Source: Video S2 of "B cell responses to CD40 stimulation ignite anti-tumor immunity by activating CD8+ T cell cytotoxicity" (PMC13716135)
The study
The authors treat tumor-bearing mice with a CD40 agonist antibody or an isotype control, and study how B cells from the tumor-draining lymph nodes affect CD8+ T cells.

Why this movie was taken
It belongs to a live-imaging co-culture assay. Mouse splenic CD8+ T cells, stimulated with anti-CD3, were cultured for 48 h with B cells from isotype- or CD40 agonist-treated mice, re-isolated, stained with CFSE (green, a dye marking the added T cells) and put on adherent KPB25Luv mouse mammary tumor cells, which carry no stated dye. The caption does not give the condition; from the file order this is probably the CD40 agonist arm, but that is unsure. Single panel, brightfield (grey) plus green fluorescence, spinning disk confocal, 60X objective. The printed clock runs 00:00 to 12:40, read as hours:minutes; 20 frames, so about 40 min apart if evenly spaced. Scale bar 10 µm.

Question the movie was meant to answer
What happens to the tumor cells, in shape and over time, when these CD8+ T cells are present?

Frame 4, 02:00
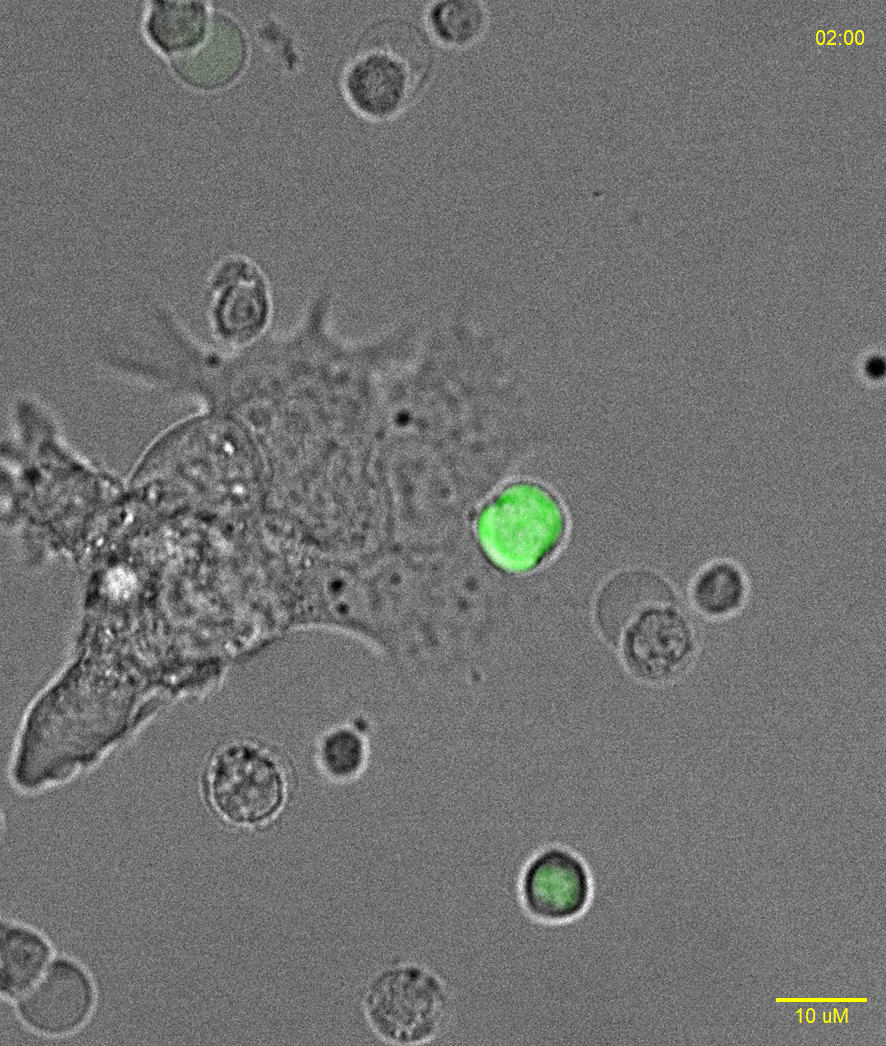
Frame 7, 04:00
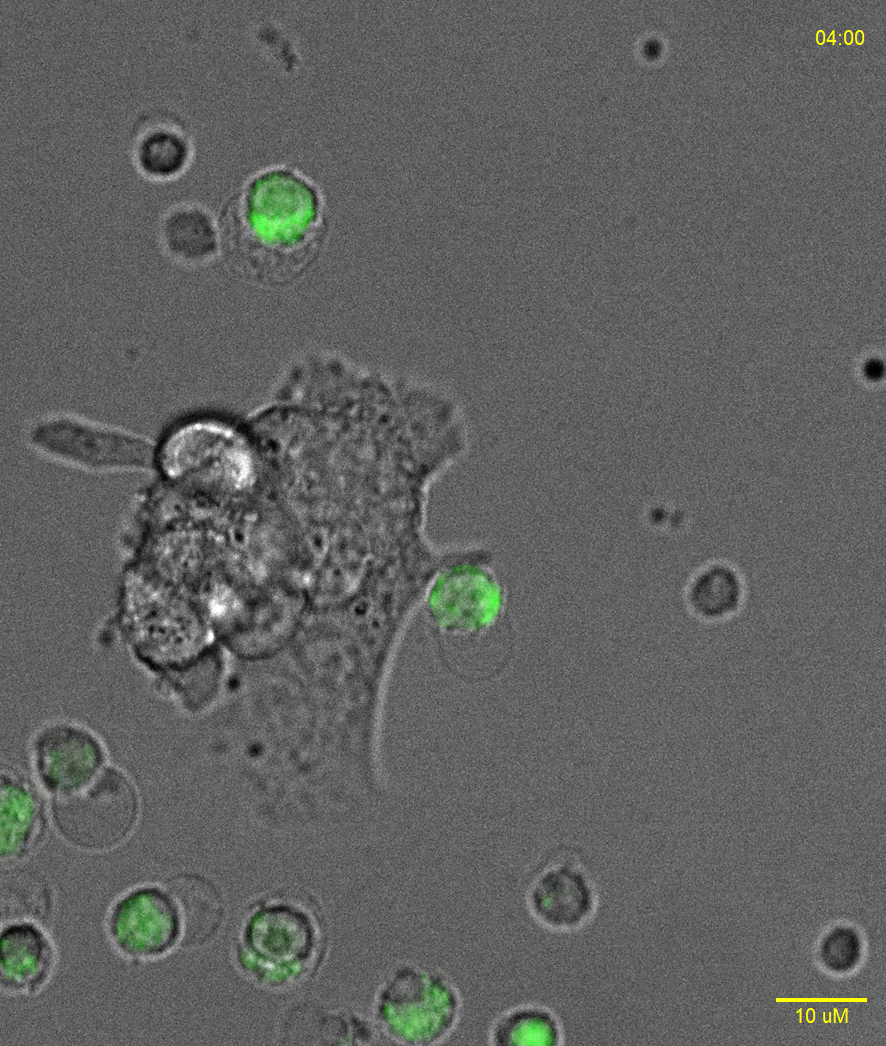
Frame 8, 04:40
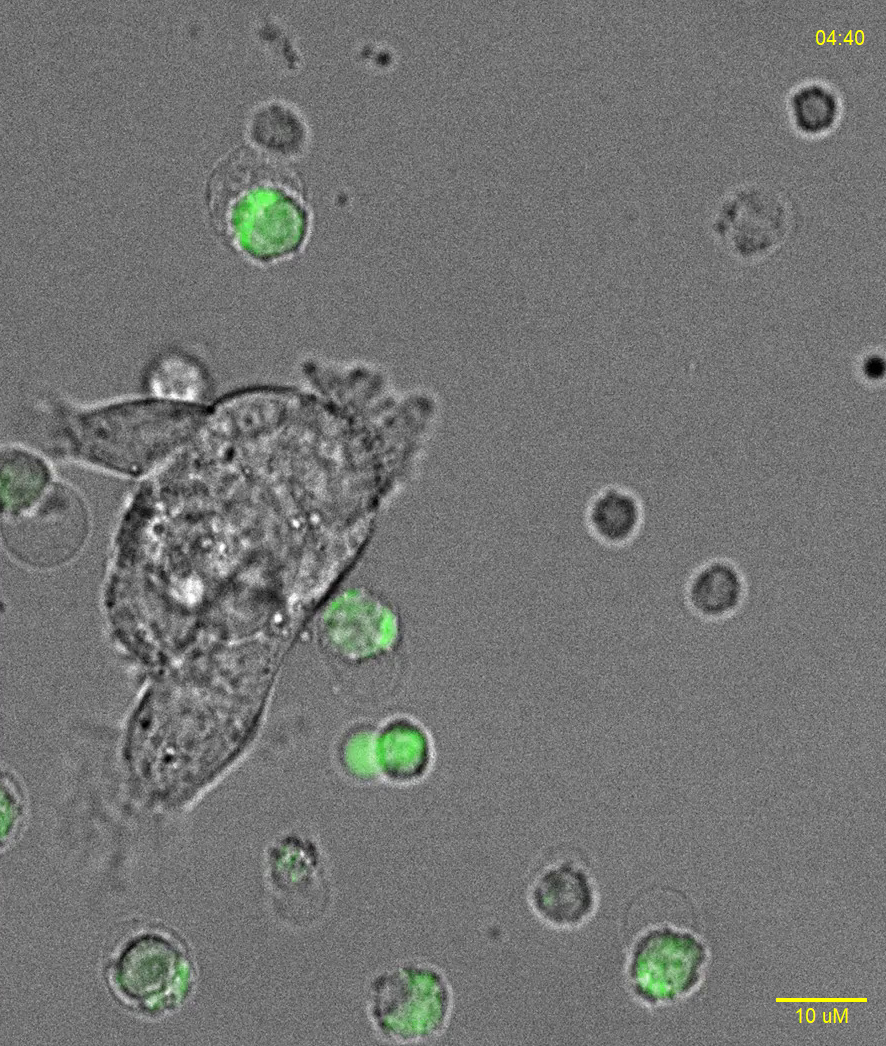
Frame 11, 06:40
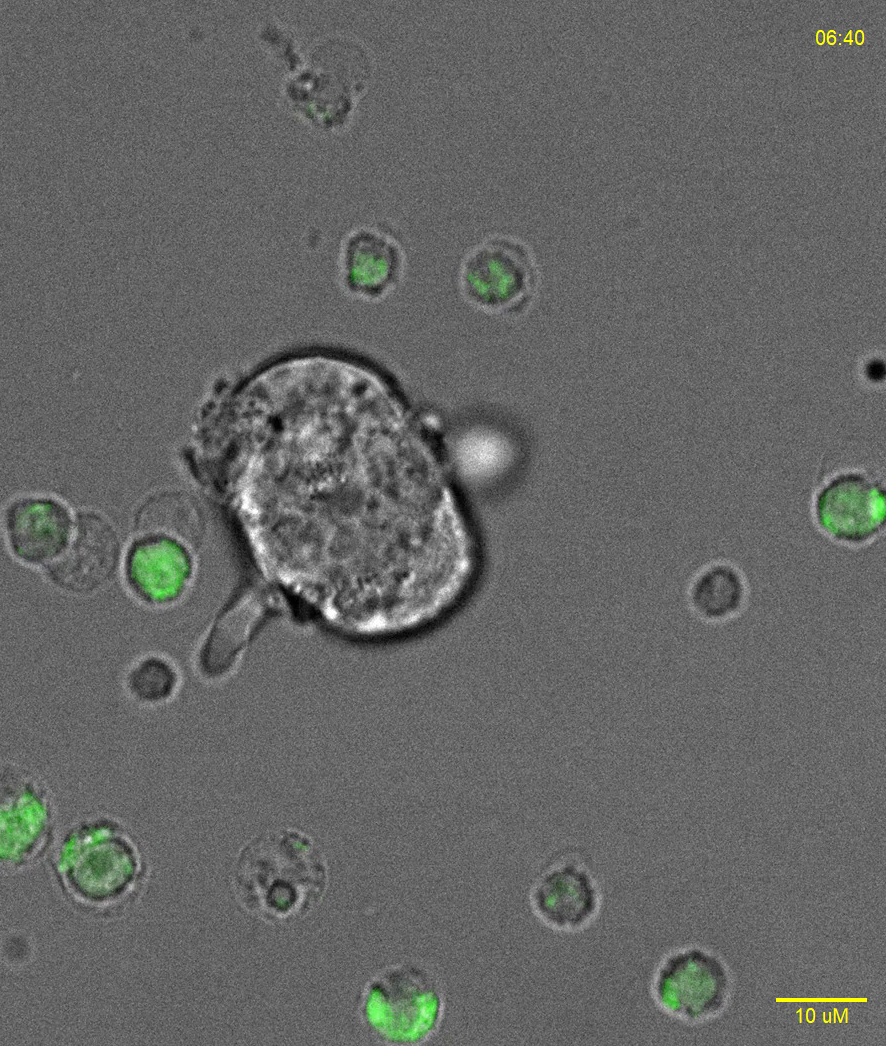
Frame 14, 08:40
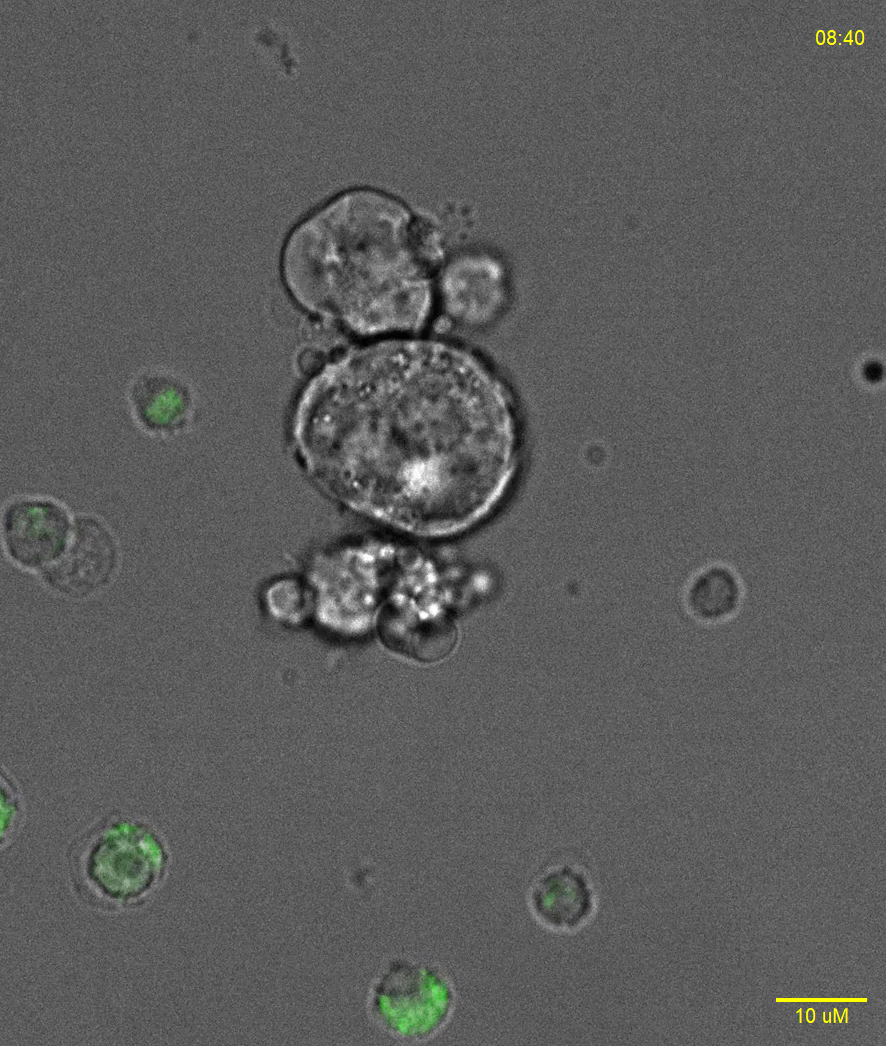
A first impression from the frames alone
The first tumor structure to round above focus appears where the long-lasting T cell had been. At 04:40 the blistered T cell sits on the retracting tumor edge. At 05:20 a refractile, CFSE-negative body 8-9 µm wide lies within about 4-5 µm of that spot. It probably becomes the swollen body of 07:20 and the upper fragments of 10:00. The notes favored the T cell on the opposite edge as the likelier killer, because blebs came soon after that contact. If this body is tumor material, the first local injury instead lies at the contact held for more than 4 h by a T cell that was itself dying. The alternative is that the body is the T cell lifted out of the optical section, where confocal CFSE would be lost while brightfield still shows it. Contact does not prove a hit.

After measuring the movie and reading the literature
Bright ball may be the T cell, defocused
A bright ball without green dye appears where a T cell had sat on the tumor edge, but it cannot be called tumor, because a T cell in the companion movie once looked the same and then regained its green signal.

No test available here can identify the ball as T cell or tumor: there is no z-stack, no tumor dye and one event in one island. What follows is a weighing of evidence, not a proof.

The event is real as a picture. At 04:40 a CFSE-positive, blistered T cell 8.2 µm wide touches the retracting tumor edge. Forty minutes later a bright refractile ball lies 3.8 µm from that position, with no displayed green in 4 of 4 frames, although other cells in those frames are green. A similar ball is seen along the edge to 07:20; its identity between frames is inferred.

The claim that it is tumor rests on missing CFSE, and that is not enough. In the companion movie, one attached T cell reads 34, 28, 3, 0, 49, 33 in green over six frames, while its brightfield peak rises to 136 and falls again. At zero green it is 6.2 µm wide, against 6.4 µm for our ball. Two weaker pairs in this movie look like the same switch. The overlay is clipped at zero and its scaling seems to vary between frames.

This is not a general rule. Of five companion-movie frames with a strongly refractile T cell, only one has lost all green, and fine texture, my stand-in for focus, does not track green (rho -0.12). Two other zero-green frames are not strongly refractile. Later in this movie, green-negative defocused balls among the fragments look much like ours and are probably tumor. A granular cell 17.5 µm away might instead be the T cell's remnant.

Against tumor, the island border runs unbroken beside the ball, no neck is seen, and the ball does not grow. At 07:20 its core overlies or lies in a clear bleb with its own sharp rim, so the proposed swelling may be two objects. A larger refractile dome is already present on the opposite side at 04:00, so 'first' does not hold as stated.

I put the contact T cell, lifted out of focus, at about 55%, tumor material at 30% and another leukocyte at 15%. Whether the long contact injured the tumor is untested in every case.

The source paper, as far as read, uses the movies for bulk killing scored by rounding; its figures could not be opened. Sublethal hits accumulating over contacts are known from PMC8410835. Nothing new is established. The practical point is narrow: in these two movies, a refractile ball without green should not be scored as tumor on that basis alone.

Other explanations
1. Tumor bleb or rounded fragment (finder's reading), about 30%. For: zero green for 4 of 4 frames; similar defocused CFSE-negative balls lie among the fragments later (frames 13, 15, 16, 20); true blebs are on this flank by 07:20. Against: no neck, unbroken border, no growth; one S1 T cell looks the same.
2. A different, dye-poor or defocused leukocyte that replaced the T cell, about 15%. For: many weakly green round cells drift through; the ghost 17.5 µm away could be the T cell. Against: the ghost resembles the small granular ghost of frame 8 (green 5.6 versus 4.9; T cell 37.6), although that match needs a 40 µm move.
3. Missing green frame: excluded for frames 9-12, where other cells are green; true for frame 6. A display threshold hiding weak signal is not excluded.
4. First injury at the long contact: untested even if the body is tumor; n = 1 island, 40 min steps, several T cells, earlier rounding elsewhere at 04:00.

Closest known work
PMC8410835 (opened, passages only): CTL killing of tumor cells by additive sublethal hits; lag from first binding to target death 1.8 ± 1.5 h in MEC-1/OVA fibroblasts; contact duration correlates with number of hits; most in vivo apoptotic events follow several contacts. Same: contacts of minutes to hours precede target death, and CTLs also engage dead bodies afterwards. Different: reporters and traced single cells; the passages read do not map first-bleb position to contact site.
PMC4011687 (not opened, abstract opening): live microscopy of CTL kinematics and killing of skin cells.
PMC9813862 and PMC9184626 (not opened, abstract openings): perforin release at, and positioned within, the synapse.
Left as new: nothing established. Confocal loss of out-of-focus fluorescence while transmitted light still shows the cell is established optics.

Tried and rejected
Measurements against my reading: only 1 of 5 strongly refractile S1 T-cell frames has zero green; fine texture does not track green (rho -0.12, p 0.55); 2 of 3 zero-green S1 frames are not strongly refractile; Spearman with brightfield peak weakened from -0.49 (n 25) to -0.43 (n 26) when the left cell's frame 3 was added and the measuring disk made smaller; the 08:00 CFSE+ cell is 14 µm from the last core, so no smooth return to green; similar CFSE-negative balls occur among probable tumor fragments.
Also tried: amplified green maps (exact zero, but clipped); threshold-area sizing, which gave no result in frames 9 and 14 and was replaced by radial profiles. The four literature searches found no paper on bleb position relative to contact.

